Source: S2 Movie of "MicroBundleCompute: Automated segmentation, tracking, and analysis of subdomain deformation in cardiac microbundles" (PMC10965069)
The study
The authors present open-source software that follows natural image texture in label-free movies of beating engineered heart tissue and computes displacement and strain across the tissue. They test it on synthetic movies and on three experimental platforms.

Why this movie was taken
It is the software's output for Example 9 of the "Type 1" platform. Human iPSC-derived cardiomyocytes and human ventricular cardiac fibroblasts in a Matrigel and fibrin matrix form a bundle between two capped PDMS pillars, filmed 5–7 days after seeding (4× objective, 37°C). No fluorescent marker is used. The grey image is the tissue movie; each dot is a tracked marker point, coloured by absolute displacement in pixels (purple low, yellow high; see colour bar), measured from the first frame of the same beat. Single panel. Frame and beat numbers (from 0) are printed above. Type 1 movies were acquired at 30 Hz; pixel values quoted in the paper imply about 4 µm per original pixel. There is no scale bar, and the text does not say whether the tissue was paced.

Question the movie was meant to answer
How is displacement distributed over the tissue, and how does it change with time over successive beats?

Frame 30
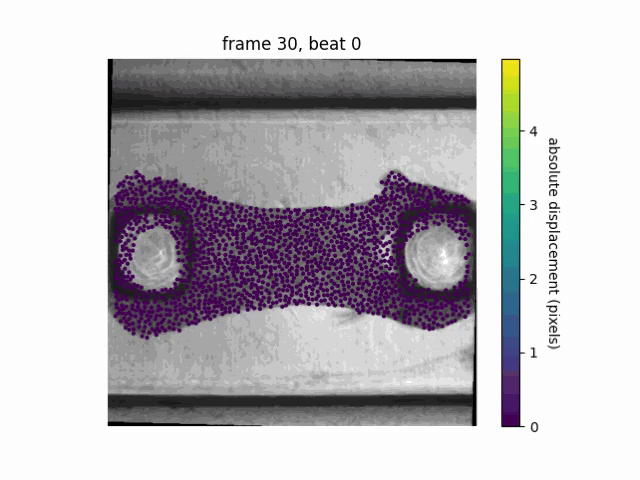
This is a small piece of engineered human heart muscle: iPSC-derived cardiomyocytes supply the force, while ventricular fibroblasts and the Matrigel–fibrin matrix bind them into one bundle anchored around two flexible pillars. In such tissue generally, an action potential spreads through gap junctions, calcium enters and triggers further release from the sarcoplasmic reticulum, and myosin pulls on actin until calcium is pumped away. Shortening cells pull against the pillars, whose elastic recoil helps re-lengthen the tissue. The waist, narrower than the ends and with inward-curving edges, fits days of compaction by cells held under tension between two anchors.

The bundle is not symmetric. At one end a thin looped strand forms an outgrowth on the margin, and the pale patch beside that pillar is nearly as bright as the cell-free background, so it is almost certainly an open gap. There the shaft ends in a free edge, and only its two flanks reach around the pillar.

The tracking follows natural tissue texture, so it will show where the muscle moves in each beat, though not directly where it generates force: a passive region can be dragged by active neighbours.

The bundle is probably at rest between contractions. Every marker reads zero displacement, but this is the beat's reference frame, so zero is set by definition and says nothing about resting tension. Beat 0 should now unfold from this baseline.

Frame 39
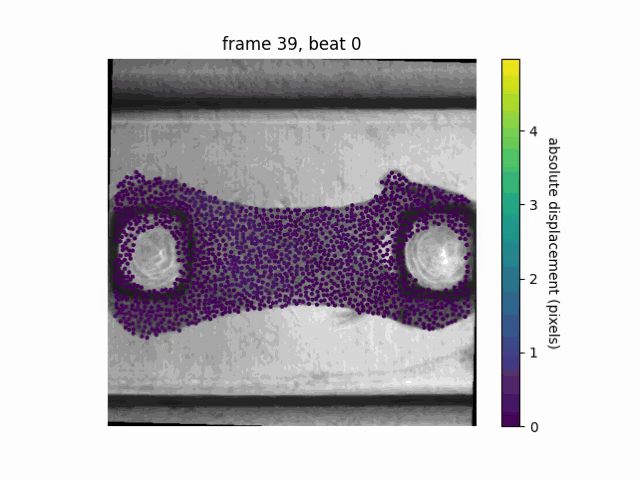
The muscle is just starting to contract. For roughly a quarter of a second the bundle stayed at baseline, which fits rest between beats. Then, within one camera frame, the whole shaft slipped by about 0.2–0.3 pixel (about 1 µm) while both pillar regions remained near zero. The markers themselves shift away from the pale gap, toward the opposite pillar. Axial movement is largest in the middle of the shaft and toward the gap; beside the opposite pillar it is smaller, with some sideways movement toward the outgrowth's margin.

Calcium has probably just risen in the cardiomyocytes, and cross-bridges are beginning to shorten them. The free edge at the gap has no pillar directly behind it, so the shaft can probably slide before either anchor is loaded. Although the displacement map looks brighter on the side away from the outgrowth, the shift is too small and too widespread to mark a firing site. Excitation would also be hard to resolve here: ventricular engineered tissue from human stem cells has conducted at about 21 cm/s (PMC6946709), which crosses a millimetre in about 5 ms, well within one frame.

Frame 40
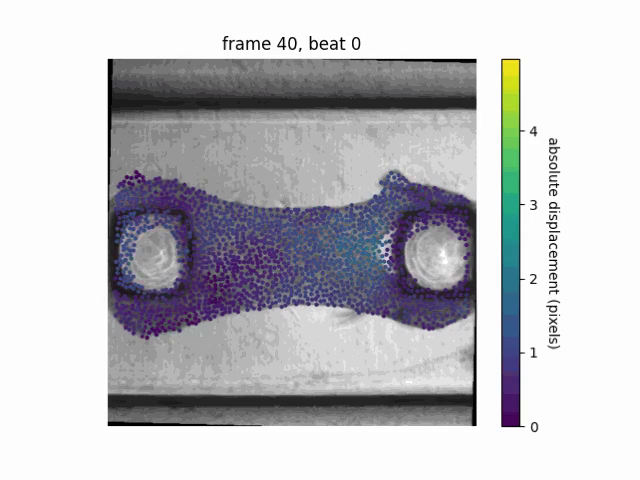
Contraction has now spread through the bundle: within one camera frame (about 33 ms) nearly all the tissue has begun to move. This fits rapid electrical coupling, with calcium-activated myosin now shortening myocytes along the whole shaft, although mechanical pull alone would also reach passive regions.

The largest shift, just under 2 pixels (about 7 µm), is in the free edge of the shaft beside the pale gap, which moves toward the opposite pillar. That opposite pillar's head has already bent inward by about 1 pixel, and the pillar beside the gap by a little under 0.5, so both anchors are being loaded together. Between the two inward-moving ends, part of the shaft near the opposite pillar is nearly still. Little displacement there need not mean weak contraction.

The flanks beside the gap have moved about 0.7–0.8 pixel, more than their own pillar. The muscle is probably taking up slack in these side strips before that pillar bends fully, while the gap itself carries no load.

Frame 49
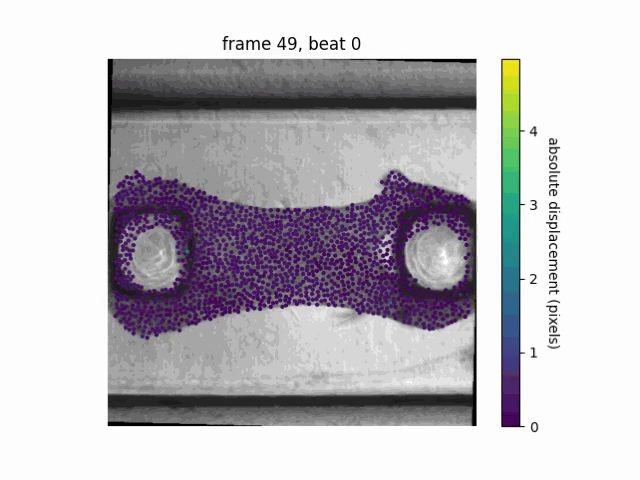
The muscle has completed one twitch: it peaked about 0.1–0.15 s after motion began, then relaxed over roughly 0.2 s. The rapid, nearly complete return to baseline suggests that calcium was cleared, cross-bridges detached and the pillars and matrix recoiled elastically, with little lasting deformation.

At the peak, displacement grew from a nearly still spot in mid-shaft to about 3 pixels (12 µm) at the free edge beside the gap, as expected when shortening adds up with distance from a balance point. Both pillars bent inward, but unequally: the head of the pillar opposite the outgrowth moved about 3 pixels and the other about 1.5 (6 µm). The markers that moved most behind the first pillar lie on its cap, so they report bending. A bundle held only by two pillars pulls about equally on both, so the first is probably the softer anchor, or the tissue grips it higher up; in other devices, pillar bending depends on where the tissue sits along the pillar's height (PMC12683227). At the other end the free edge moved further than its pillar, so the gap widened by nearly 2 pixels.

Both pillars were about one-third of the way from rest at frame 47 and returned together. The shaft beside the softer anchor still held about half its axial shift. The single extreme marker beside that post is probably mistracked.

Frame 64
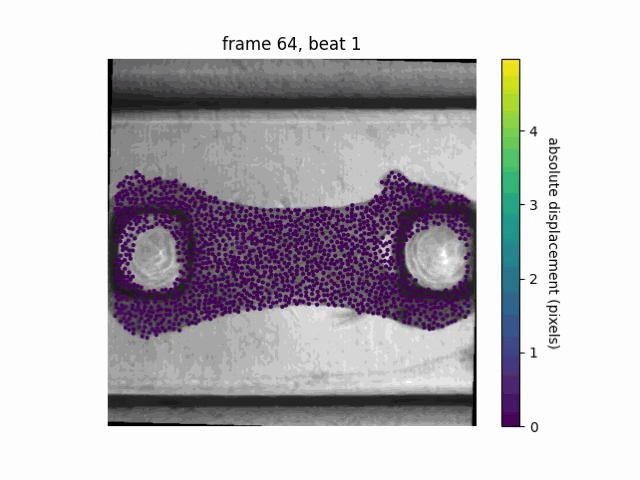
The muscle is in its rest phase between twitches. A faint residual shift in the shaft, well under 1 pixel, faded over the first 0.1–0.15 s, so relaxation had a short slow tail, probably the last cross-bridges detaching while matrix and pillars settled. After that, no region moved detectably. This pause probably lets the cardiomyocytes finish returning calcium to the sarcoplasmic reticulum and recover excitability. If the tissue is unpaced, some may be drifting toward threshold, as iPSC-derived cardiomyocytes commonly do.

The change to beat 1 is not a new contraction: the software resets zero during rest, so any small unrecovered deformation is now hidden. The extreme marker beside the post stayed displaced while its neighbours settled, and vanished at the reset, strengthening the mistracking reading.

No second twitch has begun about 0.83 s after the first started, putting the rate at this interval below roughly 72 beats per minute.

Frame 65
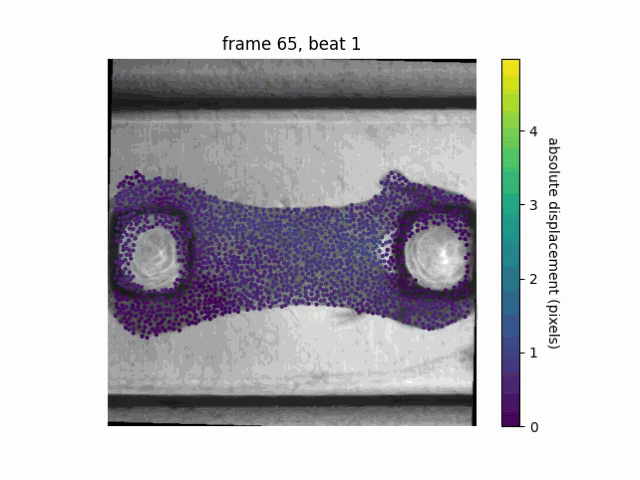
The muscle has begun its second twitch: within one camera frame (about 33 ms) almost the whole shaft has gone from rest to a shift of roughly 0.5–1 pixel (2–4 µm). Such a fast, widespread start again fits rapid electrical coupling, with calcium probably just switching on the cross-bridges. The two onsets are about 26 frames apart (0.87 s), or about 69 beats per minute, but one interval cannot distinguish pacing from spontaneous firing.

As in the first twitch, the free edge beside the pale gap moves most, about 1.2 pixels, and it moves toward the opposite pillar. The pillar beside the gap has bent by only about 0.3 pixel while its flanks have moved about 0.4. Shortening is therefore probably still being taken up at the unattached edge and in the flanks before it fully loads that post.

The head of the opposite pillar has already bent inward by about 0.5 pixel, while one shaft corner near it remains almost still. Shortening there is probably being cancelled between the slide away from the gap and the inward pull of that end.

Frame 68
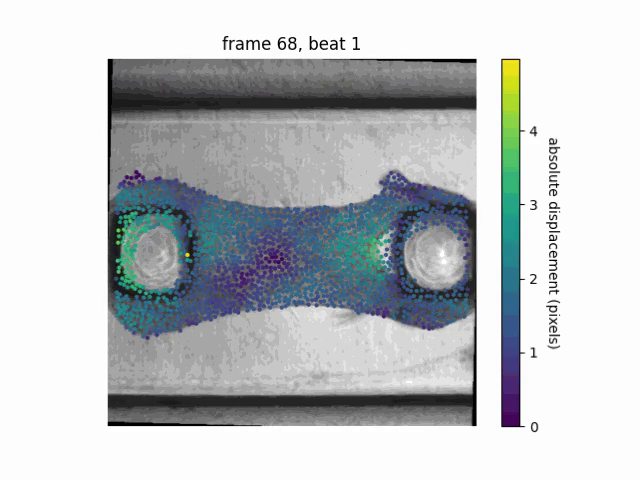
The muscle has shortened almost to the plateau of its second twitch: displacement rose steeply over the first two camera frames, then nearly levelled off. Cross-bridge force is probably now close to balancing the elastic load of the pillars and matrix. The free edge beside the pale gap reached about 3 pixels (12 µm), while the pillar on the other side of the gap bent only about 1.5. The gap therefore widened, as expected where the shaft has no direct hold on the post.

The pillar opposite the outgrowth bent about 3 pixels, roughly twice as far as the other, and markers on its cap read about 3.5. Both pillar heads rose together and were within a tenth of their plateau one frame ago, whereas the free edge had already levelled off. The difference between the anchors is therefore one of compliance or tissue height rather than late activation at one end.

The nearly still zone shifted from the shaft corner near that post, along a slanted band, to mid-shaft. The corner that barely moved at onset was therefore not inert, and the balance point moved as both ends were drawn in. The slant suggests that motion is uneven across the width. The same map in two beats points to stable tissue structure and anchorage.

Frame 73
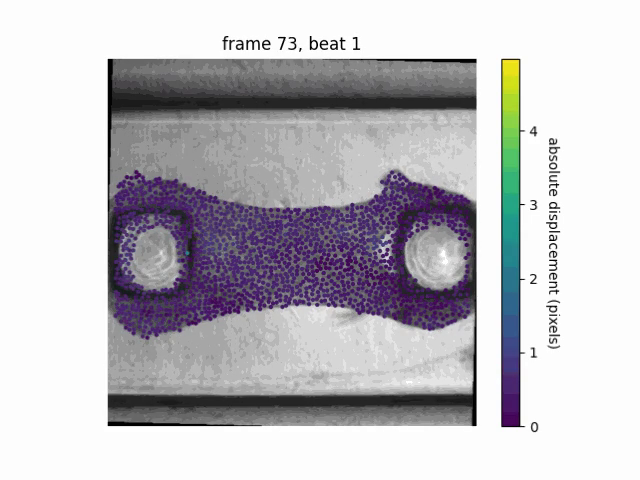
The muscle has relaxed from its second twitch. It held near peak for about one more camera frame, then shed most of its displacement over the next three or four (0.1–0.13 s). Cross-bridges are probably detaching as calcium is pumped away, while the stretched pillars and matrix pull the bundle back out. Most tissue is now within about 0.5 pixel (2 µm) of baseline, so lasting deformation is again small.

The two pillars recoiled in step. One frame ago each still held about 40% of its own peak bend; the pillar opposite the outgrowth showed the larger residual, about 1 pixel, only because it had bent twice as far. Its slower-looking return is therefore not evidence of slower myocytes or a sluggish anchor.

Within the muscle the return was less even. The shaft beside that pillar still held about half of its axial shift when the shaft nearer the gap held about a fifth, so the stillest zone drifted from mid-shaft toward the gap. Shortening on the gap side is probably released slightly earlier, though these last shifts are close to tracking noise.

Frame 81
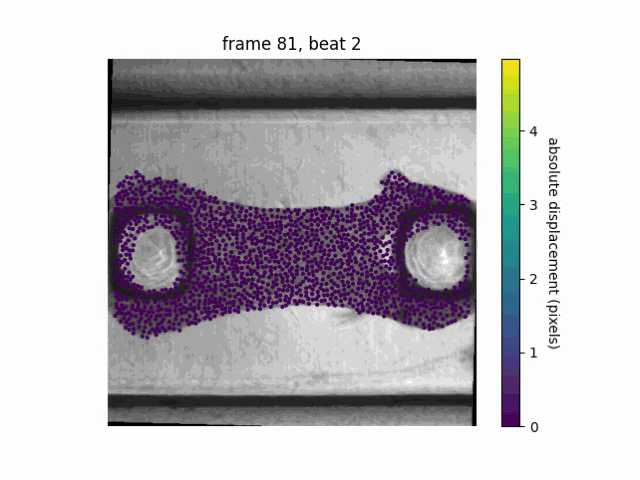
The muscle has finished relaxing and is resting again. The faint residual shift, under about 0.5 pixel and clearest in the shaft beside the pillar opposite the outgrowth, faded over roughly 0.1 s, and no region moved detectably afterwards. As in beat 0, the last cross-bridges are probably detaching while matrix and pillars settle. From onset to baseline, the second twitch lasted about 0.35–0.4 s.

The bundle was back within tracking noise of its pre-twitch position before the change to beat 2 reset zero, so this twitch left little visible deformation. The one outlying marker beside the post again stayed displaced among settled neighbours until the reset; its recurrence at this spot fits texture that tracks poorly near the post edge.

During this pause the cardiomyocytes are probably restoring sarcoplasmic reticulum calcium and excitability. If the first interval repeats, the third twitch should begin in about 0.3 s, giving a first check on rhythm regularity.

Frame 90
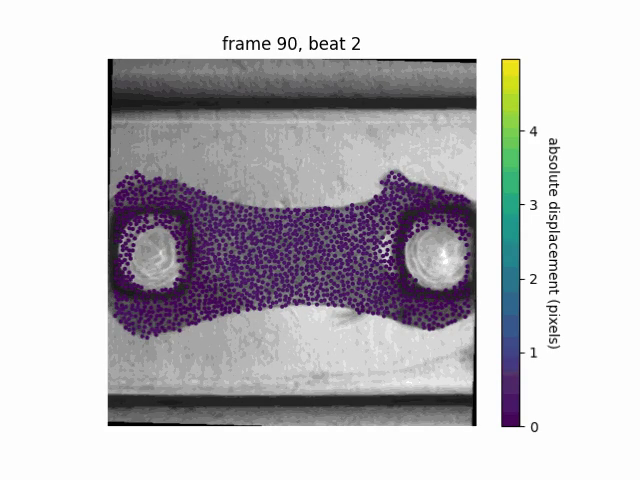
The muscle is beginning its third twitch. It stayed at baseline for about 0.25 s, then within the last camera frame most of the shaft shifted by roughly 0.3 pixel (about 1 µm) while both pillar regions stayed near zero. Calcium has probably just begun to engage cross-bridges, with too little force yet to move the pillars.

The shift is faint and widespread, with no clear still zone in mid-shaft. The markers move in one direction along the whole shaft, away from the pale gap and toward the opposite pillar, with a sideways component toward the outgrowth's margin. The shaft therefore first slides nearly as a unit, probably because its edge at the gap is free, before a balance point forms.

The first and third onsets, caught at similarly small displacements, lie about 51 frames apart, averaging 0.85 s per beat (about 71 per minute). The second was caught further along, so the apparent 26 then 25 frame intervals may be a sampling effect. The rhythm looks regular within camera precision, compatible with either pacing or a steady spontaneous source.

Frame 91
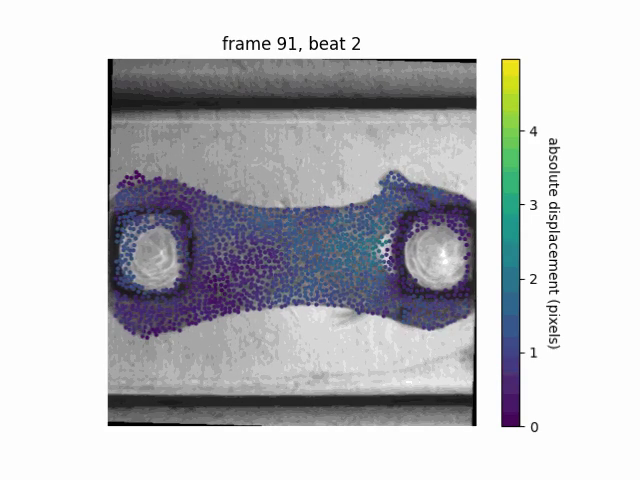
The muscle is now in the fast rising phase of its third twitch. Within one camera frame (about 33 ms), the free edge beside the pale gap went from roughly 0.3 to about 2 pixels (8 µm), probably as rising calcium recruits cross-bridges against a still small pillar load.

The head of the opposite pillar has bent inward by about 1 pixel, and the pillar beside the gap by about 0.5. The shaft beside the opposite pillar slid toward it one frame ago and now moves the other way, toward mid-shaft, while the rest still moves away from the gap. The almost still corner lies where these two motions meet, so a balance point forms once both ends are pulled, and its recurrence argues for stable structure.

Beside the outgrowth, tissue flanking the pillar on both margins moves about 0.8–1 pixel, ahead of its pillar. The bundle probably transmits its pull around the gap through these flanks, with the post bending little so far.

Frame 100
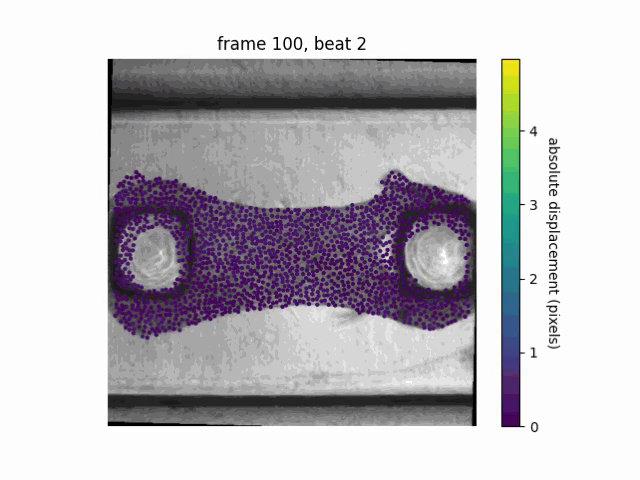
The muscle has completed its third twitch and is essentially back at rest. Shortening peaked near frame 94, about 0.15 s after motion began. Most displacement was lost over the next four frames (about 0.13 s), as calcium was probably cleared and the pillars and matrix recoiled.

At the peak, the head of the pillar opposite the outgrowth had bent about 3 pixels, with markers on its cap reading about 3.5 (14 µm), and the free edge beside the gap had moved slightly over 3. The other pillar, nearly still at onset, bent about 1.5. It received the pull through the flanks, and its smaller bend fits a stiffer anchor or a lower grip.

The still zone again moved from the shaft corner to mid-shaft, then toward the gap. At frame 98 both pillars held about a third of their peak bend, so they recoil together, although the absolute residual is larger at the end opposite the outgrowth. The shaft beside that pillar again kept a larger share of its shift than the shaft near the gap. No marker beside that post stays displaced this time, so the earlier mistracking was intermittent.

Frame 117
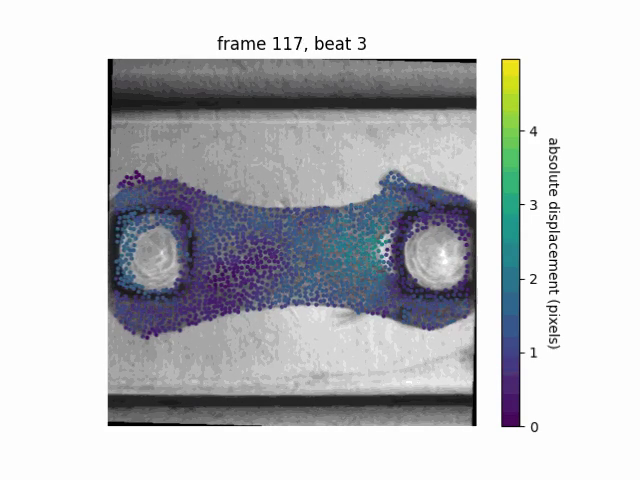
The muscle has rested and is now shortening in its fourth twitch. The faint residual shift in the shaft faded within about 0.1 s and nothing moved detectably through frame 115, so the switch to beat 3 again reset zero during rest. Motion began at frame 116, and by now shortening has carried the free edge beside the pale gap about 2.3 pixels (9 µm) and bent the opposite pillar's head about 1.4. The pillar beside the outgrowth has bent about 0.7 while its flanks have moved about 0.9, again fitting pull that reaches this post around the gap through the flanks.

Frames 39, 65, 91 and 117, each 26 frames apart, catch the four rises at progressively larger displacement. The tissue's period is therefore probably slightly under 26 frames, about 0.86 s or 70 beats per minute, and very steady, without separating pacing from spontaneous firing. This drift in phase also fits a sampling explanation for the differing onset maps: the slanted still band now lies between its onset corner and its mid-shaft peak position.

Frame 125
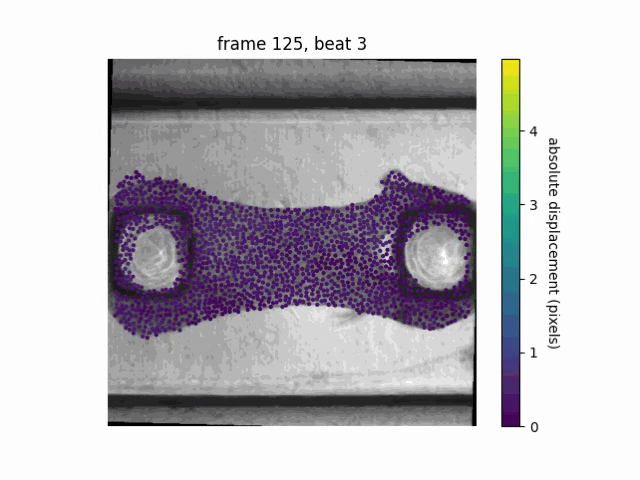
The muscle has completed its fourth twitch, and only a residual shift of less than about 0.5 pixel (2 µm) remains. Shortening was near its plateau by frame 118. It peaked around frame 120, with the pillar opposite the outgrowth bent about 3 pixels (cap markers about 3.5, or 14 µm) and the free edge beside the gap just over 3, then mostly vanished by frame 124. Similar peaks beat after beat suggest stable calcium release and load, with no visible fatigue or strong-weak alternation.

The outgrowth fell below 1 pixel by frames 121–122, while its pillar was still bent close to its peak and the free edge still held 2–3. That looped strand therefore returned before the pillar recoiled, perhaps because it is mostly passive and only loosely coupled to the load-bearing flank. The two pillars then recoiled in step, and the still spot stayed mid-shaft until late relaxation.

Around the post opposite the outgrowth, frames 72, 98 and 124 show progressively less residual motion. Relaxation therefore drifts in phase as onset did, independently supporting a period slightly under 26 frames.

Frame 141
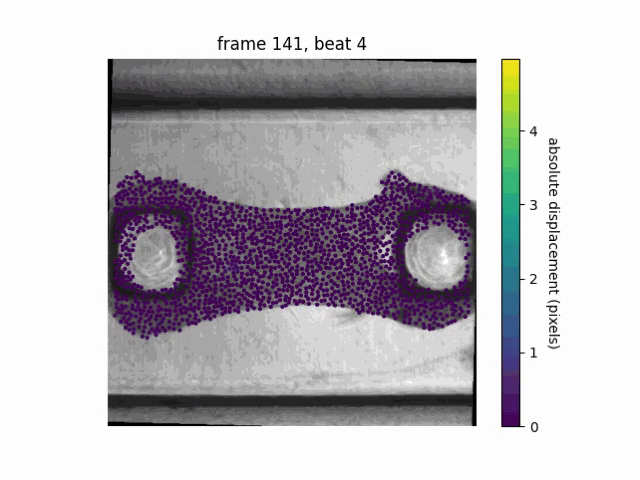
The muscle has finished its fourth relaxation and spent most of this interval at rest. The last residual shift, clearest in the shaft beside the pillar opposite the outgrowth, faded within about 0.1 s, as in earlier beats, probably as the remaining cross-bridges detached and the matrix settled. No region then moved detectably for roughly 0.4 s, and the switch to beat 4 again reset zero during this pause. Diastole therefore fills about half the cycle, probably long enough for the cardiomyocytes to reload the sarcoplasmic reticulum, which fits the similar twitch heights so far.

The fifth twitch is due about now. A few markers in the shaft near that same pillar may have shifted slightly, but the change is too close to tracking noise to call an onset. Because frame 141 shows less motion than frames 39 and 90, four cycles have probably taken slightly more than 102 frames. Together with the earlier upper limit, this brackets the period at about 25.5–26 frames (0.85–0.87 s), with no visible missed or early beat.

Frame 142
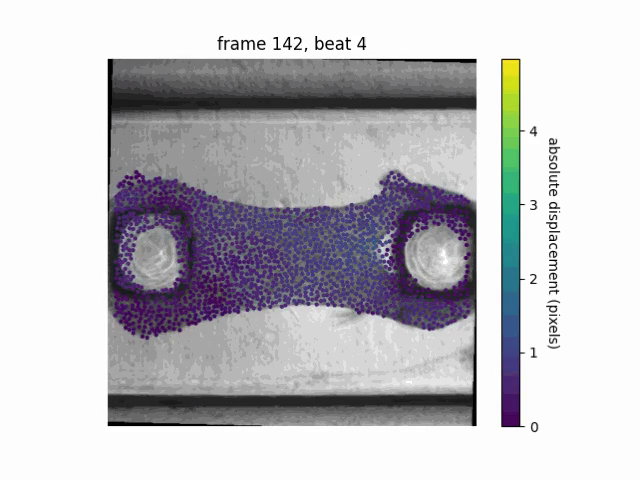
The muscle has begun its fifth twitch: within one camera frame (about 33 ms) most of the shaft went from rest to about 0.5–1 pixel (2–4 µm), again consistent with near-simultaneous excitation and calcium just engaging cross-bridges. The bundle as a whole had not moved one frame earlier, so the start falls between these two frames, and no firing site can be picked out.

The free edge beside the pale gap moves most, a little over 1 pixel. The pillar across the gap has bent only about 0.2 pixel while its flanks have moved about 0.4–0.5, so the margins probably take up the pull before the post is loaded. The opposite pillar's head has already bent about 0.5, and the shaft corner near it is almost still.

This map closely matches frame 65 in the second twitch. If the two catch the same phase, three cycles took 77 frames, giving about 25.7 frames per beat (0.86 s, 70 per minute), inside the earlier bracket. The activation rhythm and the early load path have therefore stayed stable.

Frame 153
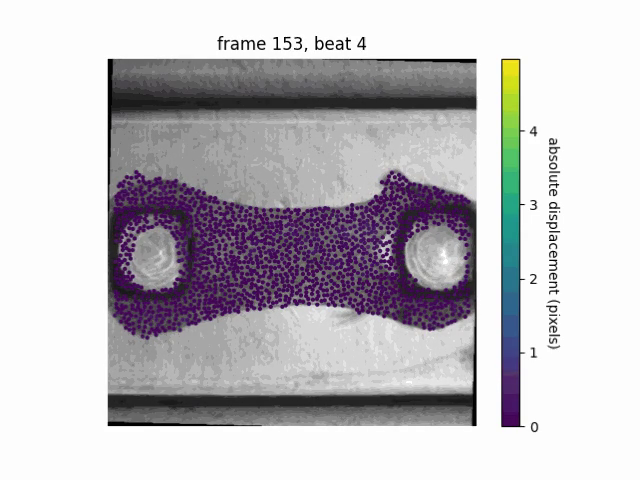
The muscle has completed its fifth twitch and is back to within about 0.5 pixel (2 µm) of baseline. Shortening had nearly levelled off by frame 144 and was still near its peak at 146, with the pillar opposite the outgrowth bent almost 3 pixels (cap markers about 3.5, or 14 µm), the other pillar about 1.5, and the free edge beside the gap just over 3. Most displacement then vanished by 151. The unchanged twitch height across five beats suggests that calcium release, clearance and elastic load are stable.

At frame 148 both pillars still held about 70% of their peak bend, so they recoil together despite the twofold difference in size. The looped outgrowth had by then lost about three-quarters of its shift, again returning before its pillar.

Near the pillar opposite the outgrowth, the half of the shaft on the outgrowth's margin moved about 2 pixels, the other half only about 1. Much of this difference is sideways: the first half shifts about 1.3 pixels outward toward its margin, the second only about 0.4 toward the other. The shortening muscle probably thickens as it shortens, unevenly across its width. The few still markers at the tissue's corner lie beyond the tissue edge and say nothing about load.

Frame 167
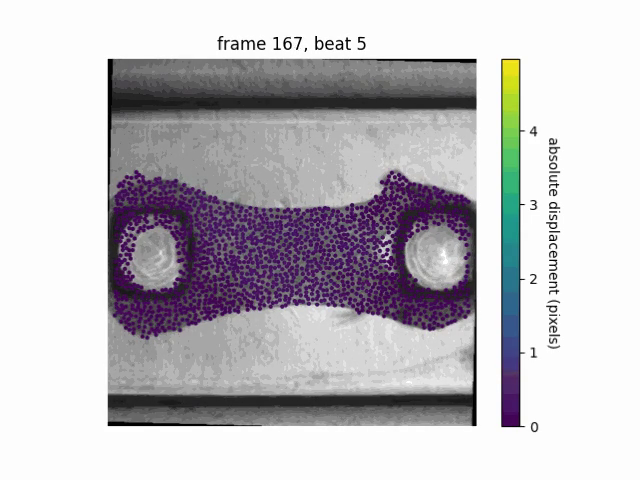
The muscle has rested and is just starting its sixth twitch. The last residual shift was still faintly present at frame 155. No region moved detectably from the reset to beat 5, about frame 158, through 166. Most of the shaft has now shifted by about 0.2–0.3 pixel (1 µm), while both pillar regions and the pale gap stay near zero, so calcium has probably just begun to engage cross-bridges.

As in frames 39 and 90, the markers move away from the gap toward the opposite pillar, including the shaft beside that pillar. In those beats this shaft region turned round within the next frame or so and was drawn toward mid-shaft. A brief slide from the free edge followed by a reversal, once the far end is pulled in, therefore recurs at onset, and it is mechanical rather than the mark of a firing site.

Frames 90 and 167, like 65 and 142, match 77 frames apart, again giving about 25.7 frames per beat (0.86 s), without visible rhythm drift.

